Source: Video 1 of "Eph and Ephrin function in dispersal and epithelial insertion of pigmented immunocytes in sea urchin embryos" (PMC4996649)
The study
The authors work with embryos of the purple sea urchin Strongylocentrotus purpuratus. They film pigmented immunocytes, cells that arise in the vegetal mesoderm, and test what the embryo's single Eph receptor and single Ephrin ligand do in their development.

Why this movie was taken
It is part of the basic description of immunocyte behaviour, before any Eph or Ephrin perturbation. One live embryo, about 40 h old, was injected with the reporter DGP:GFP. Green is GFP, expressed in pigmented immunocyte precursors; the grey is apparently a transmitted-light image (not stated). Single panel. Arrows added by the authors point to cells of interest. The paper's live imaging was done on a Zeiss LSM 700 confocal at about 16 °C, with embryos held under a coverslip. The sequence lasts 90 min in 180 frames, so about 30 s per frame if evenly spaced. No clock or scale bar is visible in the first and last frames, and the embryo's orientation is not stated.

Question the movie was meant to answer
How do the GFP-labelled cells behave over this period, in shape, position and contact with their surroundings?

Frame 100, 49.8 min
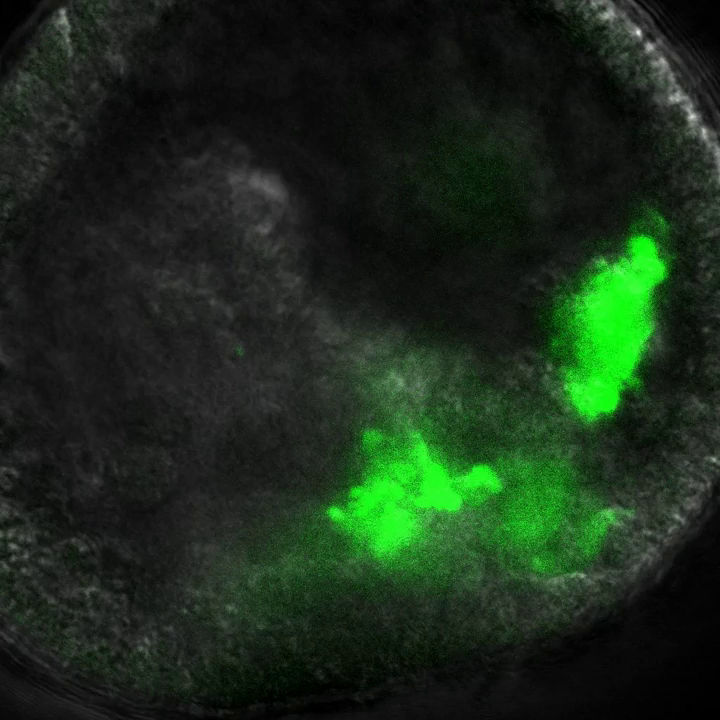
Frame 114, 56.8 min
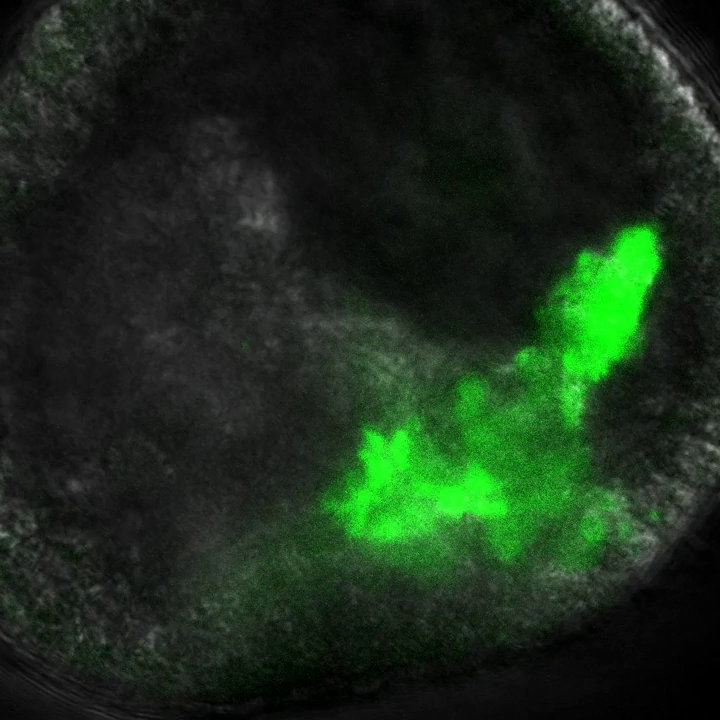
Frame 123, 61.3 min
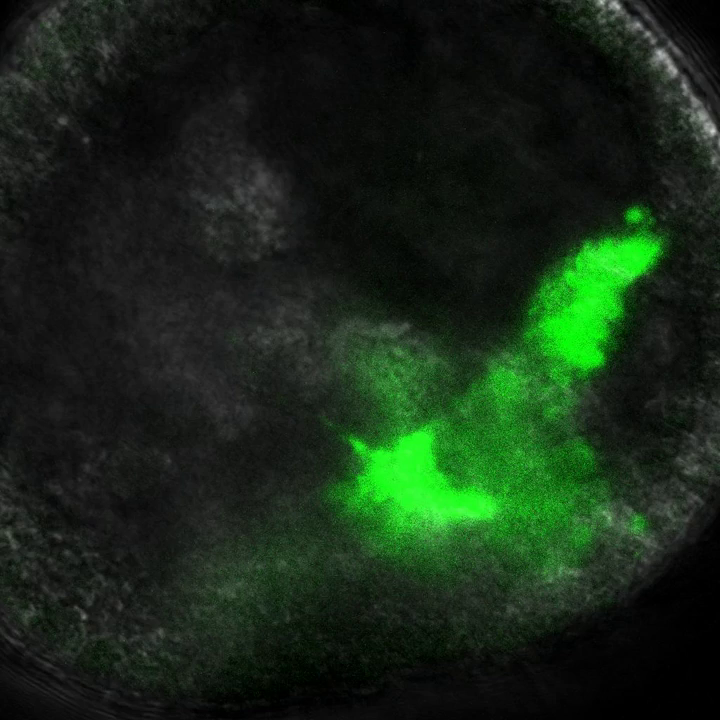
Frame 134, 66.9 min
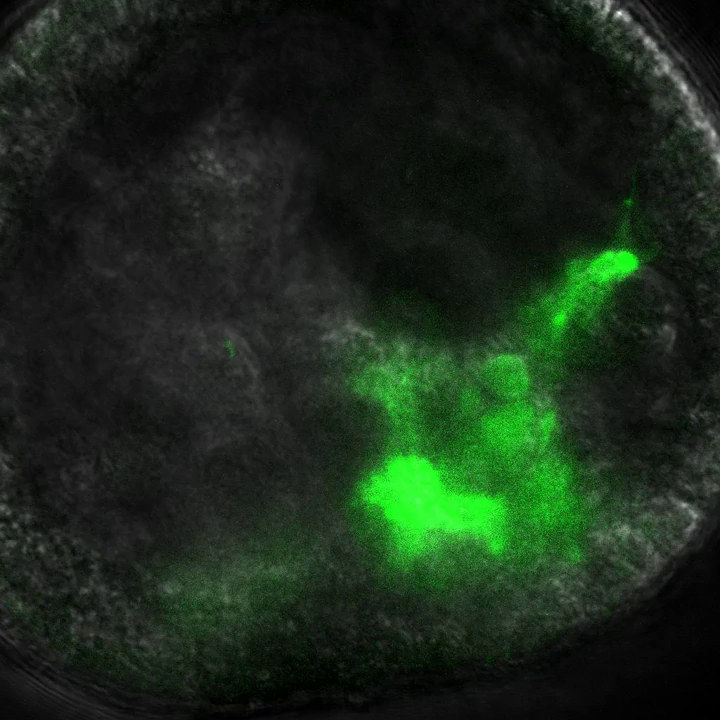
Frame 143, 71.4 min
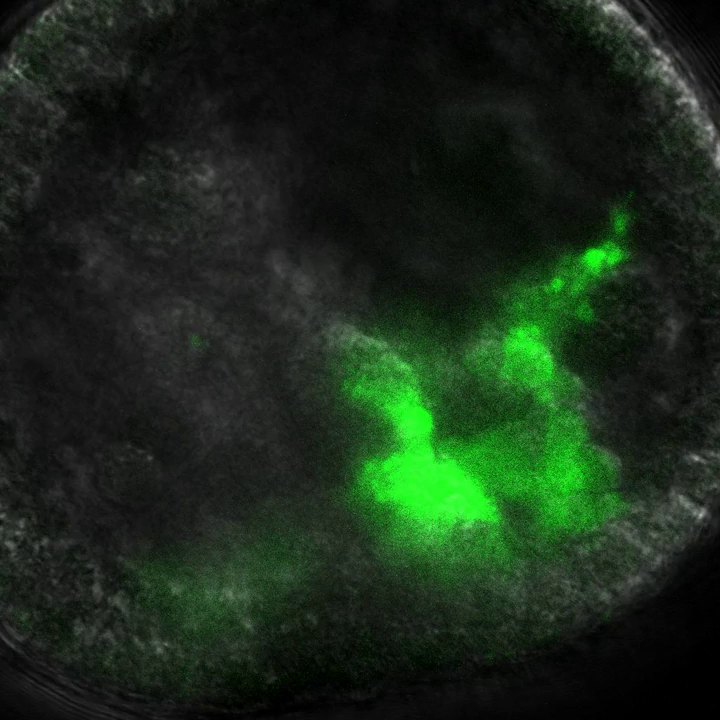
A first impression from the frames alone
Cytoplasm seems to travel in discrete packets along processes too thin to see. Intense GFP bodies repeatedly appear separate from the cell and then join it: a bead ahead of the arm at 48.8 min, a wedge on a barely visible neck at 69.4 min, paired beads at 82.0 min and an isolated oval at 90 min. They are about as bright as the body while the link is dim or absent. This suggests that thin processes persist and cytoplasm is pumped into their ends, so some apparent growth and retraction would be filling and emptying. It would also explain outgrowths returning along similar paths. A process weaving through the focal plane could look the same.

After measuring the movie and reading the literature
Bright beads probably reflect single-plane view, not packets
Bright separate-looking blobs do appear beside one labelled sea urchin immune cell, but most of the gaps hold a dim glow wider than a thin process, so lobes moving through a single focal plane are likelier than cytoplasm pumped along hidden threads, although this movie cannot settle it.

The movie has one focal plane, so the tests that would settle this, a z-stack and paired membrane and soluble labels, cannot be run. What follows concerns one labelled immunocyte precursor, or overlapping cluster, in one embryo.

Bright bodies do sit apart from its main mass: a bead at frames 96-99, a wedge at 136-141, and several lobes at 160-180. They are far above noise, though clipped by the display.

The first reader inferred connecting processes too thin to see. I measured the dimmest point of the link in 15 bead-frames and compared it with a real thin filament elsewhere in the movie. In 11 of 15 the link is 21-48 px wide; the filament is 5-16 px. Every link is also brighter than the filament. That suits a thick lobe partly out of the plane. But 4 of 15 links are narrow, and local haze complicates the widths. Edge softness does not help: the bright wedge is almost as soft as its neck.

Objects do leave this plane. The upper cell's peak falls from 226 to 83 between frames 46 and 56, though the reading partly recovers before the tracker catches another cell. The wedge neck becomes a solid process by frame 142.

Transport is not seen. The one clear track, the wedge, goes toward the cell. When it appears, the body does not dim. Against my reading, bead and body trade signal in two episodes, frames 144-149 and 153-157, and slow changes lean the same way (r = -0.33 to -0.35), within what time-shifted data give. Some beads enlarge in place with little prior glow. These fit ordinary lobe or bleb inflation, and are why I give plane crossing only about 60% and inflation about 28%.

None of five other movies shows packet travel. Two show swellings on visible strands, and fixed cells in Fig 1A have dotted processes; their owners and dynamics are uncertain.

The passages read describe EMT and attachment for this movie, not these bodies, and no figure shows this sequence. The nearest paper opened shows zebrafish germ-cell blebs filling by cytoplasmic inflow, so even the inflation reading is a familiar kind of event.

Seen: separated bright bodies, mostly wide dim links, one inward movement. Untested: depth, ownership of the lobes, and flow. Pumping along hidden threads is not supported, at about 7%.

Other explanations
1. Real lobe or bleb inflation and retraction through an ordinary open neck, about 28%. For: growth in place; bead and body trade in 144-149 and 153-157; overall slow correlation has the right sign. Against: not beyond chance; at 135-136 the wedge box gains 144k while gap gains 6k and body rises 47k. Not exclusive with plane crossing.
2. Packets pumped along persistent thin processes, about 7%. For: 4 of 15 narrow links; strands with swellings in Videos 3, 5; dotted Sp1 processes in Fig 1A. Against: 11 of 15 wide links; only clear track is inward; no packet followed out along a thin link.
3. Detached fragments or a neighbouring GFP cell, about 5%. For: several GFP cells overlap; the frame 180 oval looks isolated and the movie ends there. Against: oval joined by a 28 px link of peak 102. Ownership of the lobes is not established.
Display clipping exaggerates gaps in every reading.

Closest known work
Nearest opened: PMC6391022 (passages). Zebrafish germ-cell blebs fill by cytoplasmic inflow, cell volume constant, other regions retracting. Same: rounded protrusions in a migrating embryonic cell, which is rival 1. Differs: species, volume and flow measured, no thin processes. Left as new: only packet travel through thin processes in immunocytes, which is not shown. Not opened, abstracts or openings only: PMC4764569, PMC9098217 (airinemes), PMC7617726 (migrasomes), PMC9337749 (bleb review). Seven searches (28-31, 36, 37, 39) gave no report of packet transport in sea urchin immunocytes; matching is by title and abstract.

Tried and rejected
Edge blur as proof of defocus: dropped, wedge (31-35 px) nearly as soft as neck (33-48 px). Mass exchange: trends negative, within chance; clipped signal, no positive control. Outward travel: not found in 3 kymographs. Area versus total volatility: weak, threshold-dependent. Repeated or spliced frames: no low-difference frame pair found. Swellings in Videos 3 and 5 as repeats: not shown to travel.

